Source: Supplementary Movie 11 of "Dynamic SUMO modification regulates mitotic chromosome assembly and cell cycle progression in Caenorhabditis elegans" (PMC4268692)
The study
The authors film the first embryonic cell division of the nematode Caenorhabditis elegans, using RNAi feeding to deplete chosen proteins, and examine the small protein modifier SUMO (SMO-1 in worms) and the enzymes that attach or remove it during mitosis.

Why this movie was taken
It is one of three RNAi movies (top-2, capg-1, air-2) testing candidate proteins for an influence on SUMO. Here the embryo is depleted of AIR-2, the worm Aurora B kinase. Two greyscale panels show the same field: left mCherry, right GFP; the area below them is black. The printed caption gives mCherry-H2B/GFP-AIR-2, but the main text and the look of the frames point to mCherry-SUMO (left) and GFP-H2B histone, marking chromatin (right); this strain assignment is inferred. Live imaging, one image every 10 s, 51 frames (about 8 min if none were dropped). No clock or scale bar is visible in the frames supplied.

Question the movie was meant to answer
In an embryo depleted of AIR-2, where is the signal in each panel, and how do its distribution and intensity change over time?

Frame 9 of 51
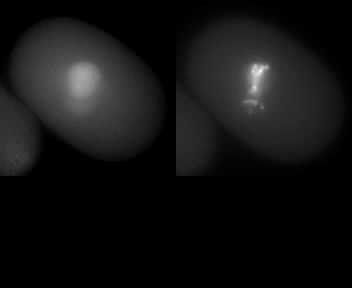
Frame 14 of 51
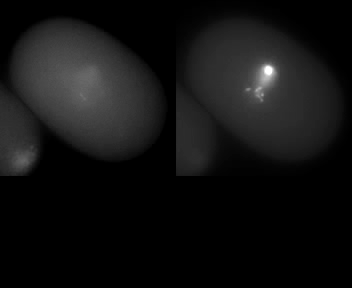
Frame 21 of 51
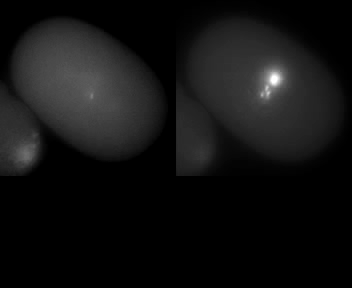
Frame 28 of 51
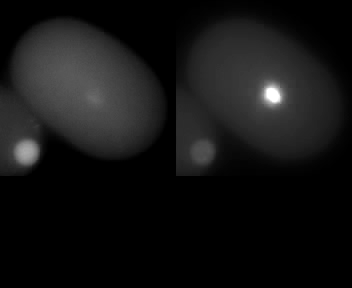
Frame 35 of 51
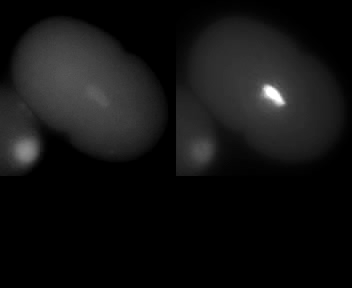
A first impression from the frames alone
SUMO focus accompanies only the smaller chromosome set. Seen: SUMO specks appear with the rods, condense to one short focus, travel with them and end at the edge of the merged mass where the smaller set entered. The far brighter H2B ball has no matching focus, even in frame 18 where the ball is sharp. Inference: the two parental sets may differ in SUMO substrates, kinetochore state or residual AIR-2, or the focus may be an aggregate carried along. Out-of-focus masking of weaker SUMO on the ball is not excluded. The unequal loading is not explained by a simple loss of chromosomal SUMO.

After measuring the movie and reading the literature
Residual SUMO spot sits on one chromosome group
In the one available movie of a worm embryo depleted of the Aurora B kinase AIR-2, a small SUMO spot overlaps part of the smaller chromosome group, while the larger and brighter chromosome ball beside it has no such spot.

The tests that would settle the meaning cannot be run: there is one air-2(RNAi) embryo, one plane, and no parental, AIR-2 or kinetochore marker. What follows is a description of that embryo and a graded guess at its cause.

After the two pronuclei break down, the smaller chromosome group resolves into rods, and the larger collapses into a bright ball. Once the panels are registered, the strongest SUMO peak away from the ball falls on the rods in 11 of 11 separable frames, where rods fill at most 7.6% of the searched area. It covers only part of them, so "the smaller set is loaded" overstates it. The SUMO-to-histone ratio is lower on the ball in 10 of 10 frames, by 3-7-fold. Loaded like the rods, the ball should have shown about 30 grey levels when sharp; 5-7 were seen. Bleed-through would have made the ball brighter, not darker.

Several measurements are less favourable. In frames 14 and 18 spot and ball peaks are nearly equal in absolute brightness. Rods outside the spot are no brighter than the ball in absolute terms. Wide-window integration reduces the gap to 1.1-3.3-fold, because haze from the broken-down pronuclei is included. The spot's steps correlate with the rods at 0.63 but with the ball at 0.45, so co-movement is weak evidence.

In wild type, top-2(RNAi) and capg-1(RNAi), the two groups differ by at most about 1.6-fold in usable frames. In ubc-9(RNAi) no comparable spot appears in 14 of 14 frames. The asymmetry is therefore absent in the controls, but whether AIR-2 loss generally causes it is unknown.

Two explanations remain close. The spot may be residual chromosomal SUMO, on a set that is perhaps sperm-derived, since AIR-2 loss leaves excess DNA in one-cell embryos. Or it may be a SUMO accumulation lying among the rods: oocytes without AIR-2 activity form such bodies, some looking chromosomal only in projection. The later breakdown of the larger pronucleus, by about a minute, may add to the difference.

The paper reports an 80% loss of SUMO and pictures what appears to be this embryo and spot in Fig. 6a, without remark. Supplementary Fig. 7 does not settle it. What is new beyond PMC8172070 is modest: leftover SUMO in a live first mitosis, on one of two chromosome groups, seen once. A z-stack with parental histone labels, AIR-2 staining and gei-17 co-depletion in several embryos would decide.

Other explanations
1. SUMO accumulation or aggregate beside or among the rods (about 35%). For: PMC8172070 describes amorphous SUMO accumulations near oocyte chromosomes without AIR-2 activity, some appearing chromosomal only in projection; here the spot is single and compact and step correlation does not clearly favour rods over ball. Against: it appears in frame 14 as a streak on a rod and is on rod H2B in 11 of 11 frames.
2. Timing (about 10%). The upper pronucleus loses SUMO about 60 s after the lower. Against: the spot appears about 8 frames after the lower release; the ball has none by frame 24, about 14 frames after its own.
3. Focus or thickness masking (about 6%). For: single plane, thick ball. Against: the ball is sharp in frames 18 and 22-24 and still has no peak.
4. Centrosome SUMO, which the paper reports (about 3%). Against: one spot, not two, and it lies on the rods.
5. Bleed-through or display effects (about 1%). Against: the brightest GFP object has no spot.

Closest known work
PMC8172070 (opened, passages): nearest. Oocytes without AIR-2 or its kinase activity lose ring-complex SUMO and often form SUMO accumulations near chromosomes; one-cell embryos lack polar bodies and carry excess DNA. Same: lost chromosomal SUMO with leftover SUMO bodies when AIR-2 activity is missing. Left as new: the same sort of leftover in a zygote's first mitosis, live, overlapping one of two chromosome groups, in one embryo.
PMC4268692 (source, opened): reports the 80% loss and pictures the spot without comment.
PMC5222697 (opened, passages): oocyte ring SUMO depends on the CPC and GEI-17; no parental comparison in the passages read.
PMC6679583 (opened, passages): SUMO in oocyte anaphase; not zygotic AIR-2 loss.
PMC9913629 (not opened): Aurora B sumoylation at human centromeres.
PMC3215577 (Aurora B and condensin in C. elegans): not in the open collection, unchecked.
Searches for parent-specific SUMO found nothing; this covers titles and abstracts only.

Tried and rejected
Nominal 174-px overlay put the spot beside the rods; registration corrected it. Wide-window integration shrinks the contrast because pronuclear haze is included; reported, not discarded. Two-group clustering failed in wild-type frames 72, 73, 75 and ubc-9 frames 15-17 (a cluster fell outside the chromosomes); discarded. Half-versus-half capg-1 frames 9-10 had too few pixels, replaced by a check. A daughter-size measurement failed, its furrow estimate lying outside the true furrow, so anterior side is by eye only and no longer used as evidence. Bleed-through and repeated frames (none) rejected.

